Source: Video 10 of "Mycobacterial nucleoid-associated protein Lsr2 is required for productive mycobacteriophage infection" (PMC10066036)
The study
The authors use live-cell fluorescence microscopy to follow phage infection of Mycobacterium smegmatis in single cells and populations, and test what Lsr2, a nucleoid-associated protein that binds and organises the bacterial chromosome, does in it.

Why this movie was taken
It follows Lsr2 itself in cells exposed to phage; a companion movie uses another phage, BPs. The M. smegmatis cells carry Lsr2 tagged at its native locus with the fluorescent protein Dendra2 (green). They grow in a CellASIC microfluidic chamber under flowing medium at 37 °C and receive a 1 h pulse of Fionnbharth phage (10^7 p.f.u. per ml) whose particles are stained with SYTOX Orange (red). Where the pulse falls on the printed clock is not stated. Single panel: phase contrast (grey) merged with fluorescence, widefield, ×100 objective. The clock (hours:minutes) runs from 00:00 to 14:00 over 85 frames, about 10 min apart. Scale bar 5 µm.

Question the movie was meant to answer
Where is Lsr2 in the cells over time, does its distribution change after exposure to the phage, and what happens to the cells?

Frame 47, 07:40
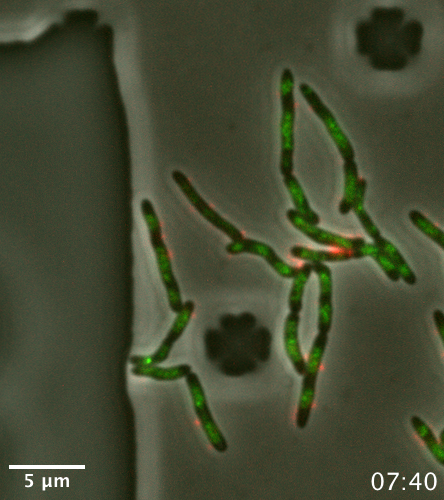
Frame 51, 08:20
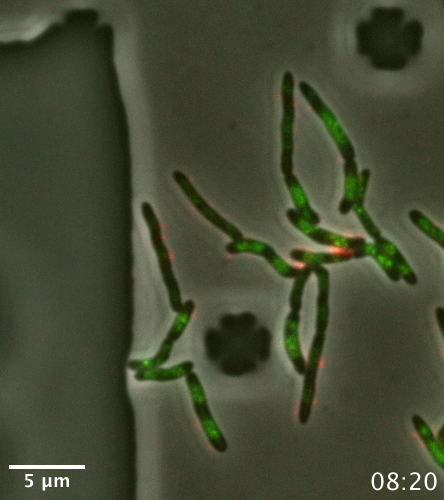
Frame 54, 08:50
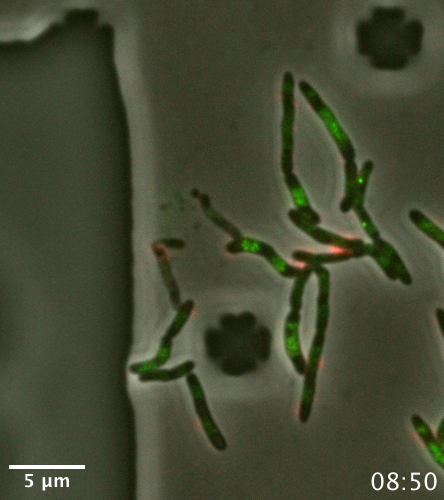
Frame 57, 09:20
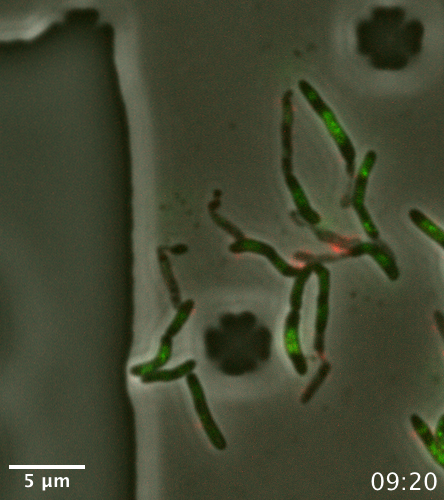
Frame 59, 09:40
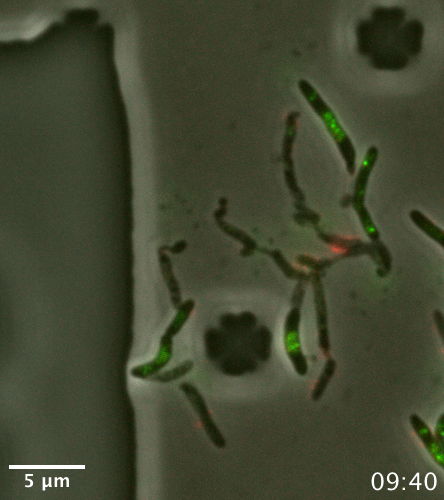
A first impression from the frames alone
Death has two stages: Lsr2 patches vanish in one step, a faint even haze then holds, and the cell ruptures later. Seen: broad Lsr2 patches disappear within one 10 min interval, and earlier measurements put the loss at about 60–70%. The cell stays phase-dark and rod-shaped for 20–100 min, then goes pale and loses most of the remaining haze. Inference: a membrane opened by holin, followed by later wall failure, fits the order. The persistent haze is harder to explain, because simple leakage should continue until rupture, especially in the loop's upper cells. Alternatives are Dendra2 quenching after a cytoplasmic pH or redox change, a burst of proteolysis, or loss of only a DNA-bound pool when phage DNA is packaged or degraded. The background does not predict a pre-lysis Lsr2 step.

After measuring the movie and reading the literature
Lsr2 glow dims well before cells burst
In one movie of bacteria infected by the phage Fionnbharth, the glow of a tagged DNA-binding protein fell to about a third, mostly in place, in all 12 cell segments measured cleanly, 20–100 minutes before each one burst; why it dims is untested.

The tests that would settle the cause (pH, potential or permeability probe, free Dendra2, lysis mutants) cannot be run on these movies, and only one movie pairs Lsr2-Dendra2 with Fionnbharth. What follows is a well-measured event with an untested mechanism.

After Fionnbharth arrives at about 05:10, Lsr2 leaves its foci and fills broad patches. The first reader saw these vanish before the cells burst. The two stages are real: in 12 of 12 clean segments green falls in one frame to 0.26–0.42, holds, and disappears when phase pales 20–100 min later, median 50. Two messier segments, I and K, are left out. Drops occur in nine different frames under steady background, so they are not an imaging fault.

The 'even haze' is mostly wrong. The pixel pattern survives the drop in 10 of 10 segments (0.83–0.96). But it is not pure dimming in place: patches fall to 0.31 and gaps to 0.80, gaps rise in 3 of 12, contrast falls in 11 of 12, and 5 of 13 fits have a large uniform offset. Phase is too black to exclude a small density loss, and my ring measure of escaped green missed the clouds at rupture too; box totals show no rise outside at the drop in 3 of 3 and a rise at rupture in 5 of 6.

Comparison movies differ in phage or reporter. The last frame before rupture keeps 0.37 of the signal here, but 0.96 with the same reporter and BPs, about 1.0 with MalI-mNeonGreen, and mCherry does not fall. A minority of comparison patches do fall (19% in S11, 11% in S7), the phages are recombinants, and rising mCherry could hide a partial loss.

Two readings stand. Dendra2 may dim because cytoplasmic pH or energy falls as holin-type proteins act (about 0.45); its emission is pH-dependent in cells, but the depth looks too great for simple equilibration, and BPs would have to lack the delay. Or Lsr2-Dendra2 is specifically removed (about 0.3), which explains BPs but not the uniform stop near one third. Leak and loss of a DNA-bound pool are less likely.

The paper describes relocalisation, then lysis; Fig. 5a includes dimmed intact cells without marking them. In λ, depolarisation precedes lysis by about 19 s; the mycobacteriophage holin papers opened are bulk studies. New is the single-cell step in one movie, not its cause.

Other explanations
1. Specific loss of Lsr2-Dendra2 in Fionnbharth infection, for example degradation (about 0.3). FOR: absent with BPs, where Lsr2 stays in host foci (S11); other reporters survive; patches lose more than gaps. AGAINST: complete in 10 min, stops near one third in 12 of 12, pattern kept. Untested: no Lsr2 blot.
2. Loss of a DNA-bound pool as phage DNA is packaged or cut (about 0.1). FOR: patches dim more than gaps; gaps rise in 3 of 12. AGAINST: release alone conserves light, but the total falls about 64%; MalI foci persist to rupture (S8).
3. Protein leak through a membrane hole (about 0.08). FOR: order of events; phase is too dark to exclude a small loss. AGAINST: flat plateaus; outside green does not rise at the drop in 3 of 3 boxes; mCherry retained (S2).
4. Other Dendra2 photophysics, such as redox or a dark state (about 0.05). Untested.
5. Exposure, focus, bleaching or splice artefact (about 0.02). AGAINST: 9 different drop frames, steady background.

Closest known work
Nearest opened: PMC10865782, λ in E. coli: membrane potential collapses about 19 s, and thioflavin-T enters about 13 s, before lysis. Same: a membrane step before rupture. Differs: seconds, direct probes. What is left as new is a single-cell reporter step 20–100 min before rupture in a mycobacterium, cause untested.
PMC7232613 (opened): D29 holin deletion delays M. smegmatis lysis; bulk assays.
PMC13056207 (opened): F1 phage holin-like proteins regulate M. smegmatis lysis; bulk lysis and one-step curves; word search only.
PMC3630207 (opened): Dendra2 emission is pH-dependent in plant cells. PMC2838829 (opened): Dendra2 method, no pKa.
Abstract only: PMC11054506 (PRR1, Pseudomonas: lysozyme sensitivity about 20 min before turbidity falls), PMC9113562 (D29 death signs), PMC7858621 (Lsr2 and cell cycle).

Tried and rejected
Automatic event finder (patches, not independent cells), signal in the last frame before rupture relative to earlier: main 0.37 (34 patches, 85% below 0.55); S11 0.96 (53, 19% below, which may include moving foci but was not checked); S8 1.04 (27, 4%); S7 1.00 (9, 11%); S2 mCherry 2.43 (39, 5%). So the contrast is strong but not absolute.
Controls with intermediate frames: S8 lower loop 54→21→2 with phase already paling at 21 (13→19); S7 arm 29→9→13→21→14→8 with phase 12→17. These coincide with paling, not a dark plateau.
S2 red is clipped (0.2% of pixels saturated, background at 0).
Recovery of green at rupture: not seen (B 47,674→46,362; E 34,928→29,715; centre 109,038→114,370), uninformative because of dilution.
Profile fits: slope 0.11–0.30 with offsets in the 12 clean segments; K gave 0.58 with a negative offset because it moved. Exact scaling is rejected.
Red as a permeability sign: it falls, but no free dye was intended.

